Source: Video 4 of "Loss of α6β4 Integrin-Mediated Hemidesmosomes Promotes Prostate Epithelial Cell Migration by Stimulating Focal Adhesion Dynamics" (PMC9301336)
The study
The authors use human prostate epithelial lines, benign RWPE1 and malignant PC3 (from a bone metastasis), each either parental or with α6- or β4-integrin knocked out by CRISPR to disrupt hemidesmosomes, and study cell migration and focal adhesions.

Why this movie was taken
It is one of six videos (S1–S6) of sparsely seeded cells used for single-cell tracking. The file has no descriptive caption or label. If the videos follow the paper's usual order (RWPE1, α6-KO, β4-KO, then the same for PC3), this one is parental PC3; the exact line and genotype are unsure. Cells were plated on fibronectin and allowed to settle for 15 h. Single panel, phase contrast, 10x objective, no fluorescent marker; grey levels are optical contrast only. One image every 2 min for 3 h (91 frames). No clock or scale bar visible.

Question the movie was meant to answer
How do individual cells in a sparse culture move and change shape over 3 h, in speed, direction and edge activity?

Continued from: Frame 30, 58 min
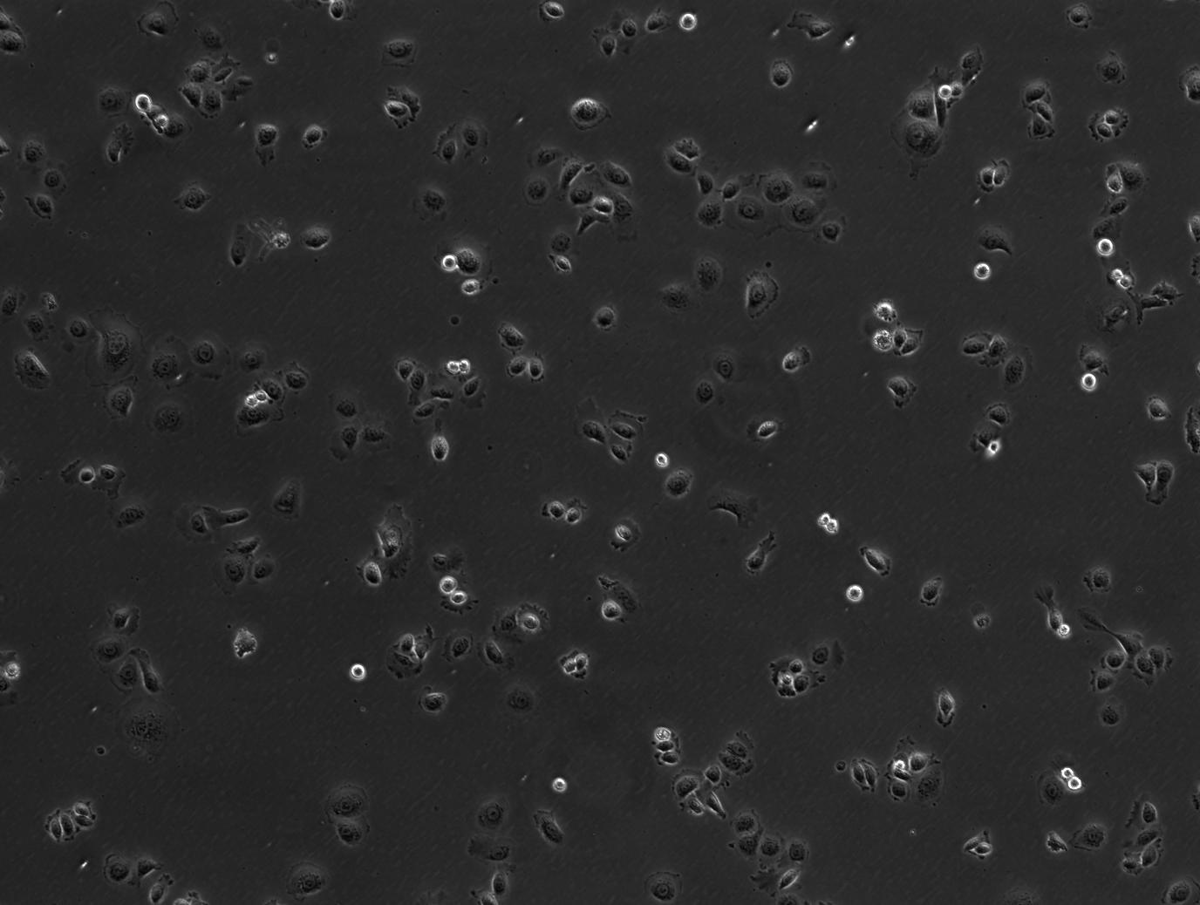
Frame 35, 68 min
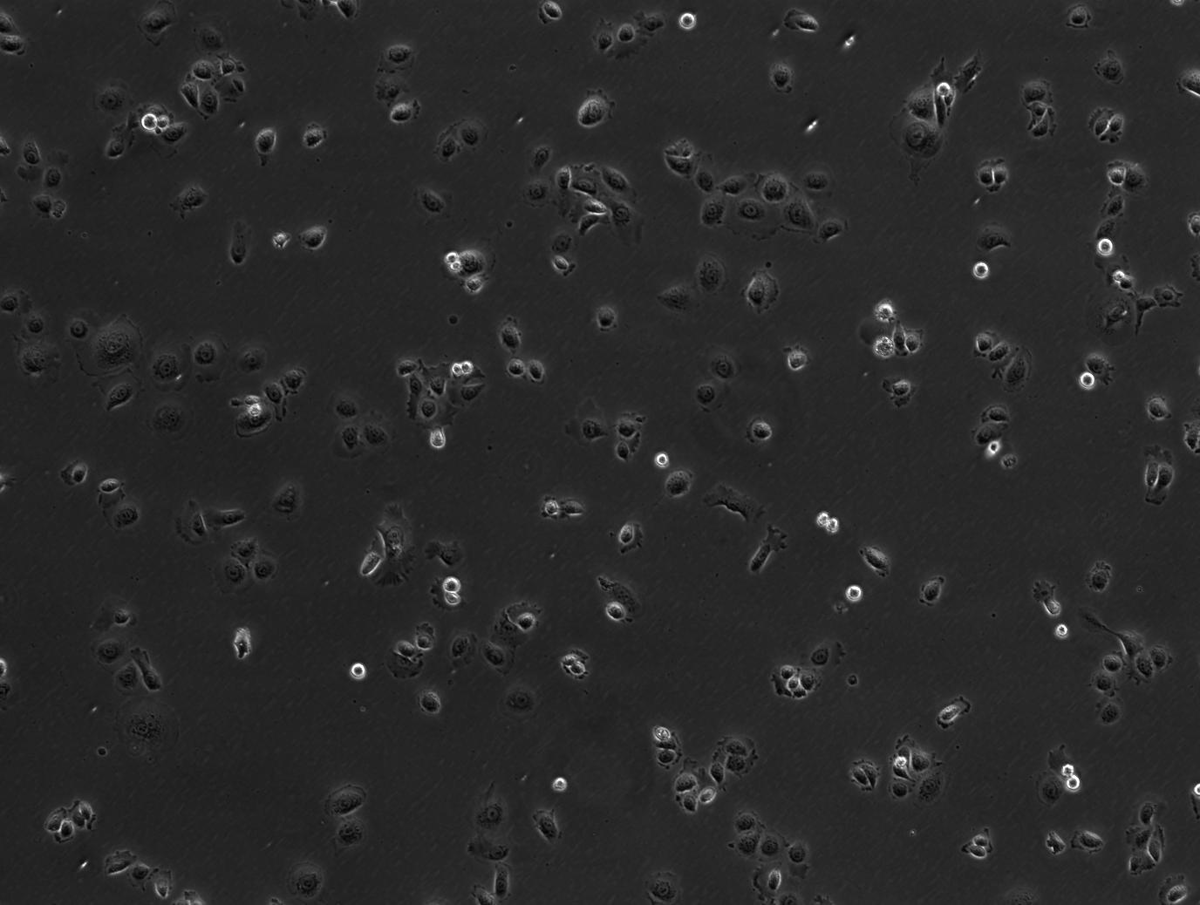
Another mitosis has just ended: the cell beside the large upper centre-left cell, rounded up since about 20-26 min, is still a single sphere at 62 min, becomes oval by 64, and is two bright lobes by 66-68. Rounding thus lasted roughly 45 min, close to the time taken by the cell right of centre, but cleavage only a few, as expected if cells wait for spindle assembly before anaphase triggers the contractile ring. The second, lower sphere right of centre and the one below left of centre remain undivided, and the pair formed by 58 min has not respread.

At the right, the cell with the long process shortens it and shifts its body that way, leaving its bright partner behind; myosin II probably pulled the body toward a front that held. Near the left edge, two touching cells separate and become compact as the lamella between them withdraws, while a large neighbour rounds its outline and keeps a broad lamella, spreading without travelling. The upper-left sphere shifts against its neighbour, suggesting weak substrate grip.

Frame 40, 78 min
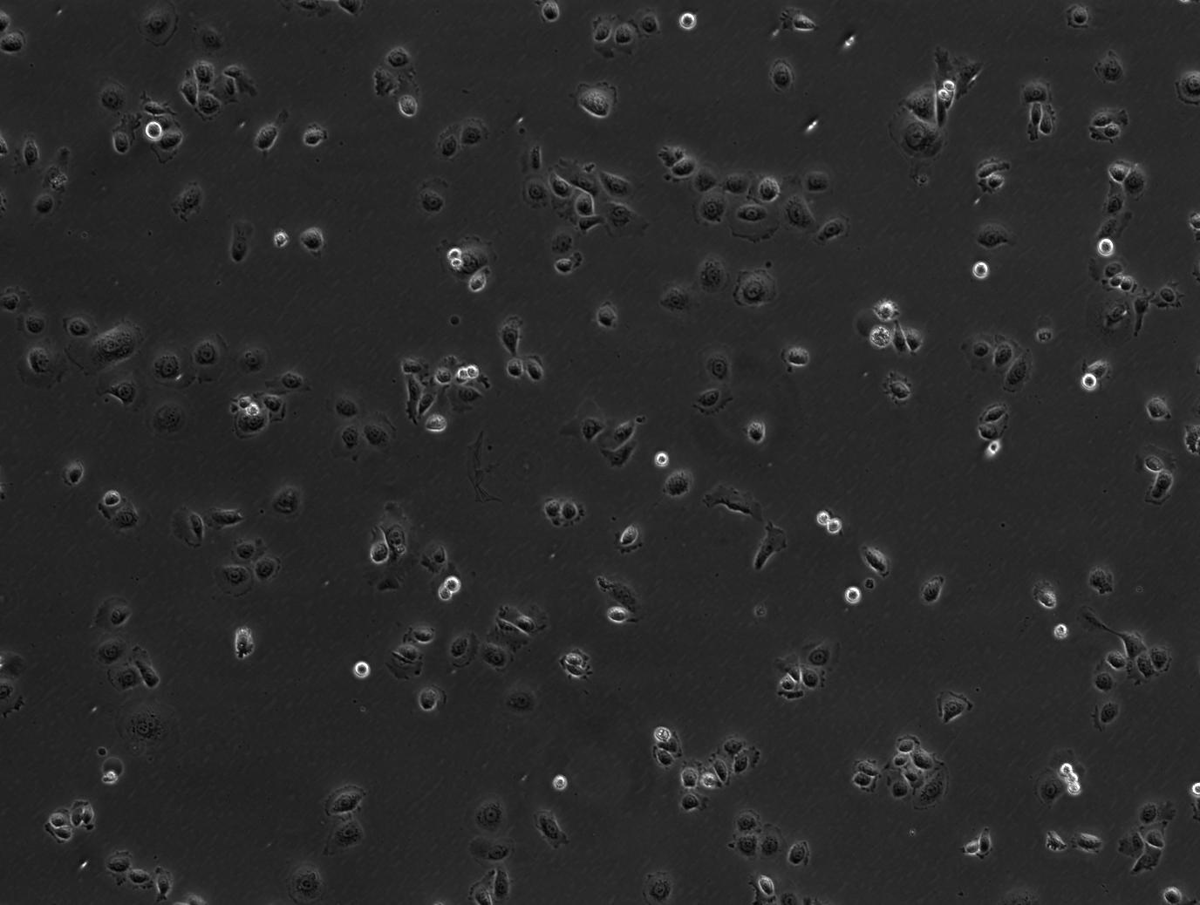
Two more cells divide in this interval while others spread. In the lower-right bright pair, the larger sphere, round for nearly an hour, is oval at 72 min and cleft by 76-78; beside the large upper-right cells, a sphere that had been round from the start is oval at 72 and a pair by 76. The spheres right and below left of centre show no furrow. The daughters formed by 58 min stay round about 20 min later, and those beside the large upper centre-left cell are also unspread. At left, an oval cell brightens into a sphere, perhaps entering mitosis.

A compact refractile cell below the upper-central row flattens into a disc with a broad lamella, and an elongated bright cell at lower right opens into a triangular fan. Actin-driven protrusion is probably outpacing cortical contraction as new adhesions hold. The large left-hand cell that had spread all round becomes elongated, so it has gained an axis, though its body hardly travels.

The upper-left double-bright body becomes one sphere beside flatter cells, so overlap or respreading fits better than division.

A lumpy body with a pale bleb arrives near the lower-left group and moves about a cell diameter in 2 min, probably a detached dying cell or debris. A translucent branched body elsewhere moves the same way, again indicating drift.

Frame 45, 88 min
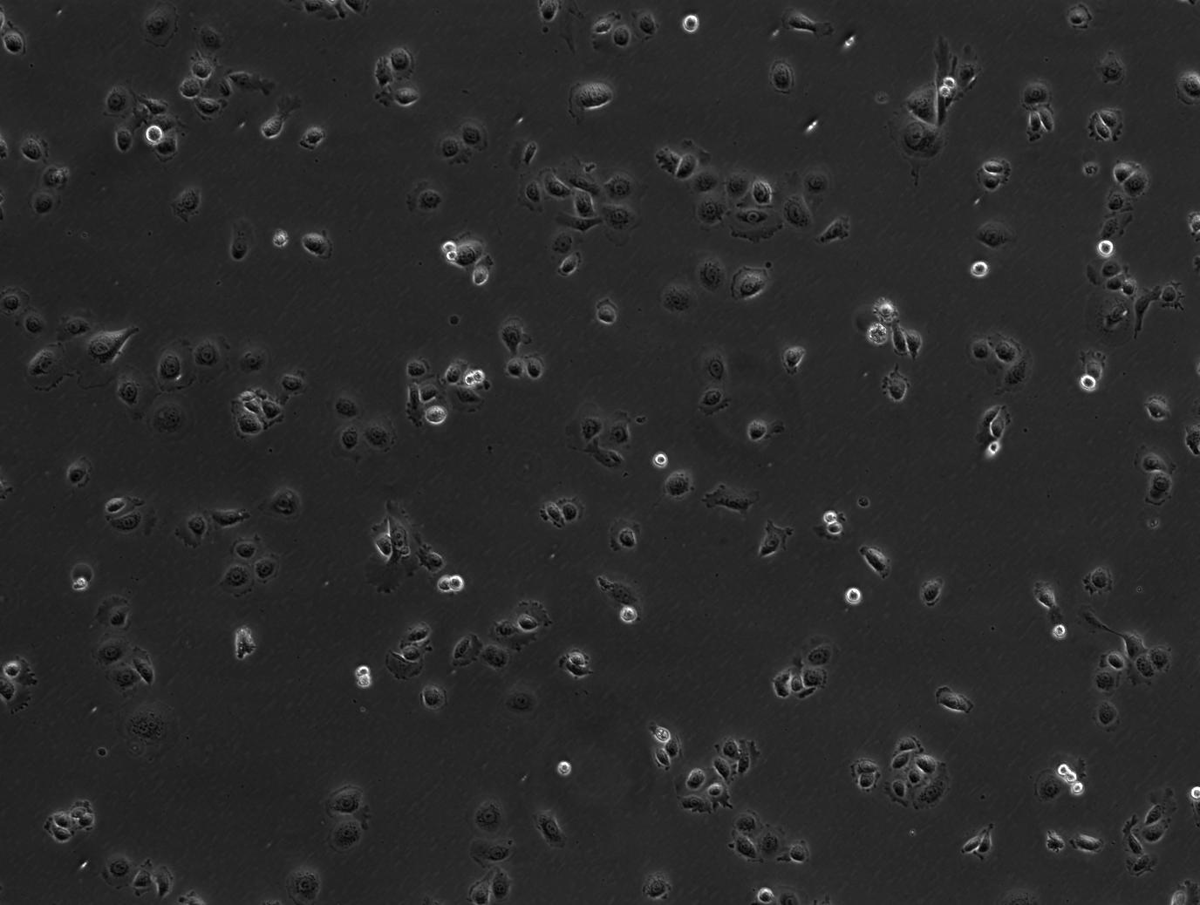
Another waiting mitotic cell divides: the sphere below left of centre is round at 80 min, oval at 82 and cleft into two equal lobes by about 84-86. Anaphase and furrowing again take only minutes after long rounding, so the wait probably lies before anaphase. The sphere right of centre still shows no furrow.

Much of the spreading I described at 78 min was not sustained. The disc below the upper-central row draws into a brighter, lopsided body and the lower-right triangular fan shortens to an oval, so contraction has probably overtaken protrusion before strong adhesions formed. The large left-hand cell tapers to a pointed end opposite its broad lamella, strengthening its front-rear axis. At left, a round cell touching a flatter neighbour dims to an oval without dividing, so its rounding was probably transient contraction rather than mitotic entry.

The blebbed body passes several attached cells at a nearly constant pace, over a cell diameter every 2 min, which fits drift of a detached cell or debris, not crawling.

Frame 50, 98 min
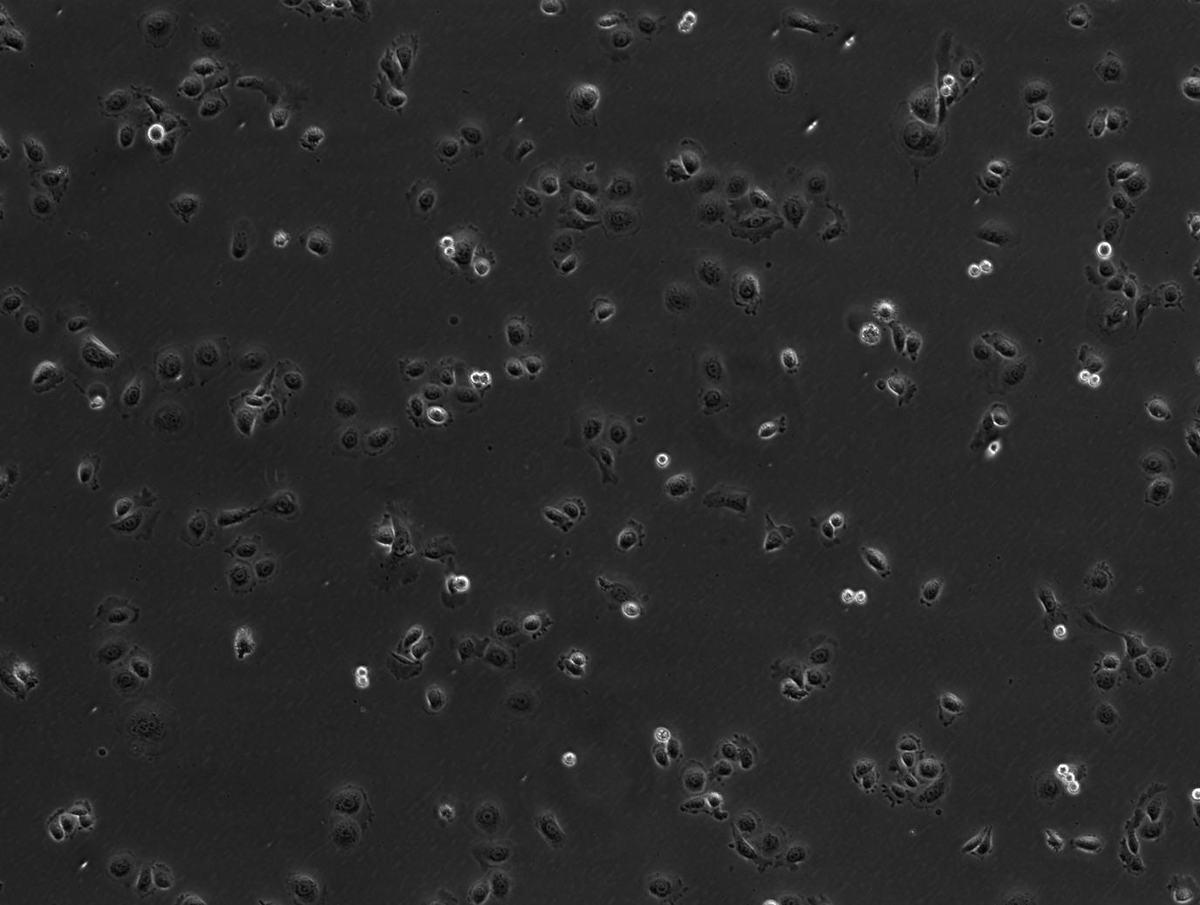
Mitotic cells divide in a burst during these 10 min, and four spheres furrow. The lower sphere right of centre is round at 88 min, oval at 92 and two-lobed by 94. Two spheres nearer the right edge form pairs by about 92-94 min, and one at the top edge by 98. All four rounded up between about 38 and 52 min, so each took roughly 42-54 min from rounding to cleavage. They therefore cleave together because they entered mitosis together; whether that shared entry is chance or some common cause is open. The pair formed by 58 min now has one daughter dimmer and flatter, so sisters respread unequally, about 40 min after cleavage.

The large left-hand cell loses its pointed tail between 90 and 92 min, and its body shifts slightly away from it. This suggests myosin tension built up until rear adhesions gave way abruptly.

The blebbed body keeps its pale part leading and passes close to attached cells without pausing. Its steady pace and its heading, shared with other free bodies, fit a detached cell carried by flow better than crawling.

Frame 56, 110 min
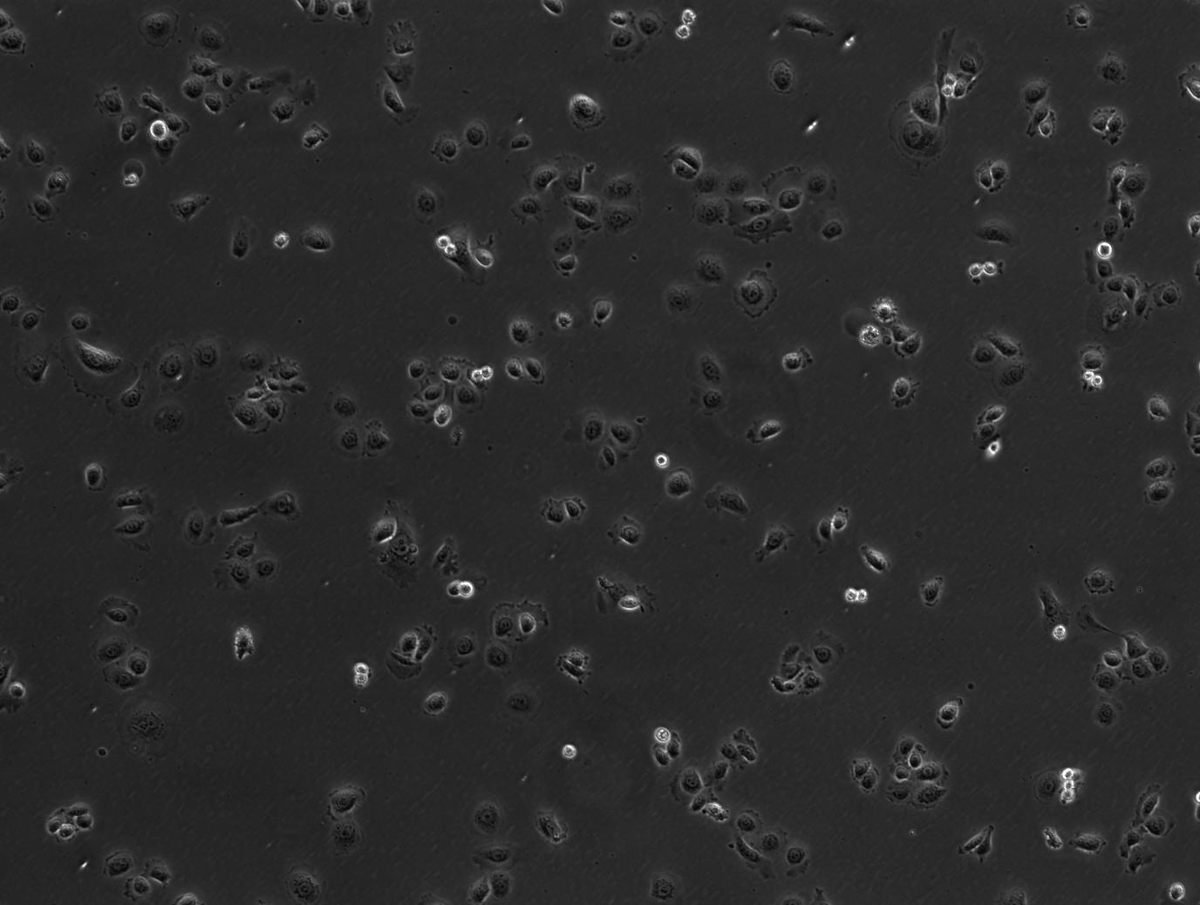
Respreading and separation dominate now, with no clear-cut new furrow. Both daughters of the cell that divided by 58 min have put out margins; the slower sister is dimmer than before but still thicker than the first, about 50 min after cleavage. The pair beside the large upper centre-left cell stays round over 40 min after cleavage, and the pair in the cluster left of centre, cleft by 44 min, is still bright over an hour later. Both sit against other cells, so recovery may be delayed because neighbours limit access to fibronectin. Pairs furrowed at 84-98 min also remain round. Below left of centre, a sphere becomes part of a two-lobed pair, but a darker neighbour already touched it, so that neighbour may simply have rounded.

At left, two overlapping cells resolve into separate flat cells, and the upper-left-centre group stretches apart. A large left-hand cell lies crescent-like behind a broad lamella, probably strongly polarised, yet its body barely shifts.

The blebbed body still moves at a steady pace while a rounder body travels roughly the same way about twice as fast, again favouring flow over crawling.

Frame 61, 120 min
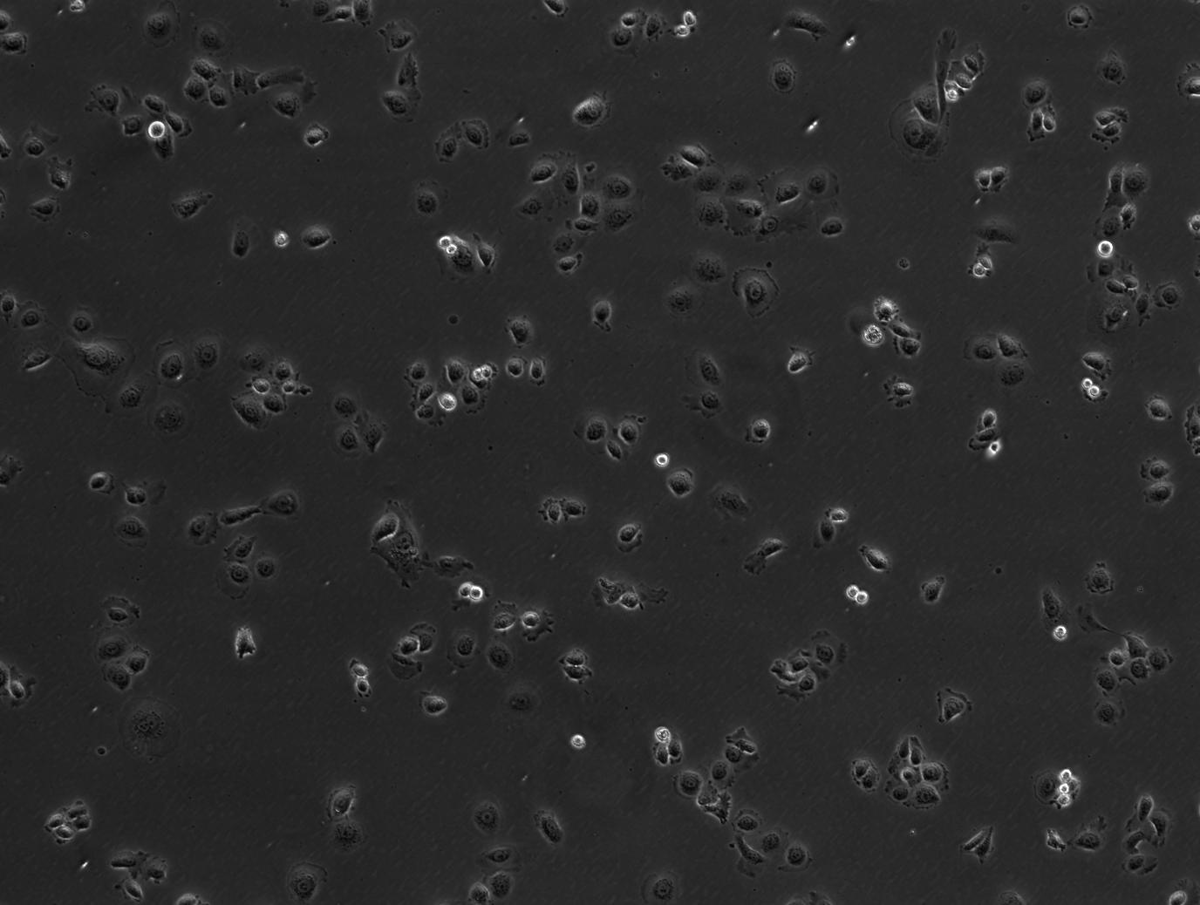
Respreading now reaches the later divisions, while migrating cells mostly repolarise without travelling. The pair below left of centre, cleft by 84-86 min, lengthens and loses brightness by 120 min, so its daughters begin flattening about 35 min after furrowing, probably as integrin adhesions re-form. One of the pairs near the right edge, furrowed at 92-94 min, also turns and dims, with an uneven rim, after only about 25 min. The pair right of centre stays bright and round, so recovery remains unequal.

Left of centre, a ragged, narrow cell becomes compact by about 114 min, then extends sideways as a flat spindle from 116 min. It turned its axis nearly 90°, probably by collapsing one actin front and building another. The large crescent-shaped left-hand cell flattens behind its broad lamella but barely advances, while an oval lower-right cell opens into a fan. Conversely, an oval cell in the cluster left of centre becomes a bright sphere, possibly entering mitosis, though no furrow is visible.

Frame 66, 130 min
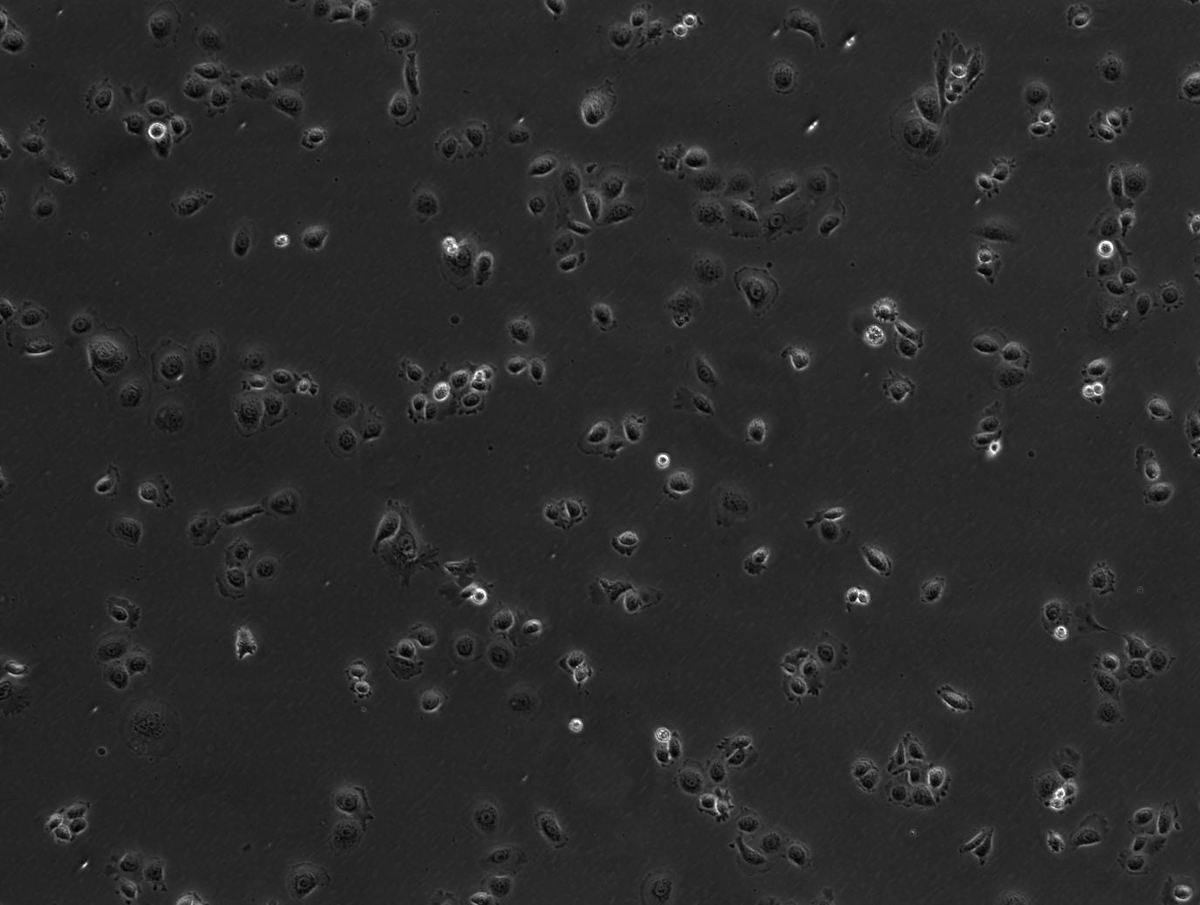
Daughter cells are now flattening one at a time, which suggests that respreading depends on each cell's own adhesion and not only on time since division. In the pair right of centre, cleft by 94 min, one daughter lengthens and dims by 130 min while its sister stays bright. Among the later pairs toward the right, one now has scalloped margins, suggesting that new adhesions and actin protrusions have formed. The pair beside the large upper centre-left cell remains bright and compact an hour after cleavage. I see no new furrow; the sphere in the cluster left of centre becomes slightly oval by 130 min but is not cleft.

Migrating cells keep exchanging shape without much travel. A long cell below and right of centre draws in to a compact oval from about 126 min, and a fan-shaped cell at lower right narrows to a spindle, probably through myosin II contraction. The large crescent-shaped left-hand cell rounds its body and loses its broad lower lamella, leaving lamella mainly on the other side, so its front is moving to what was its rear.

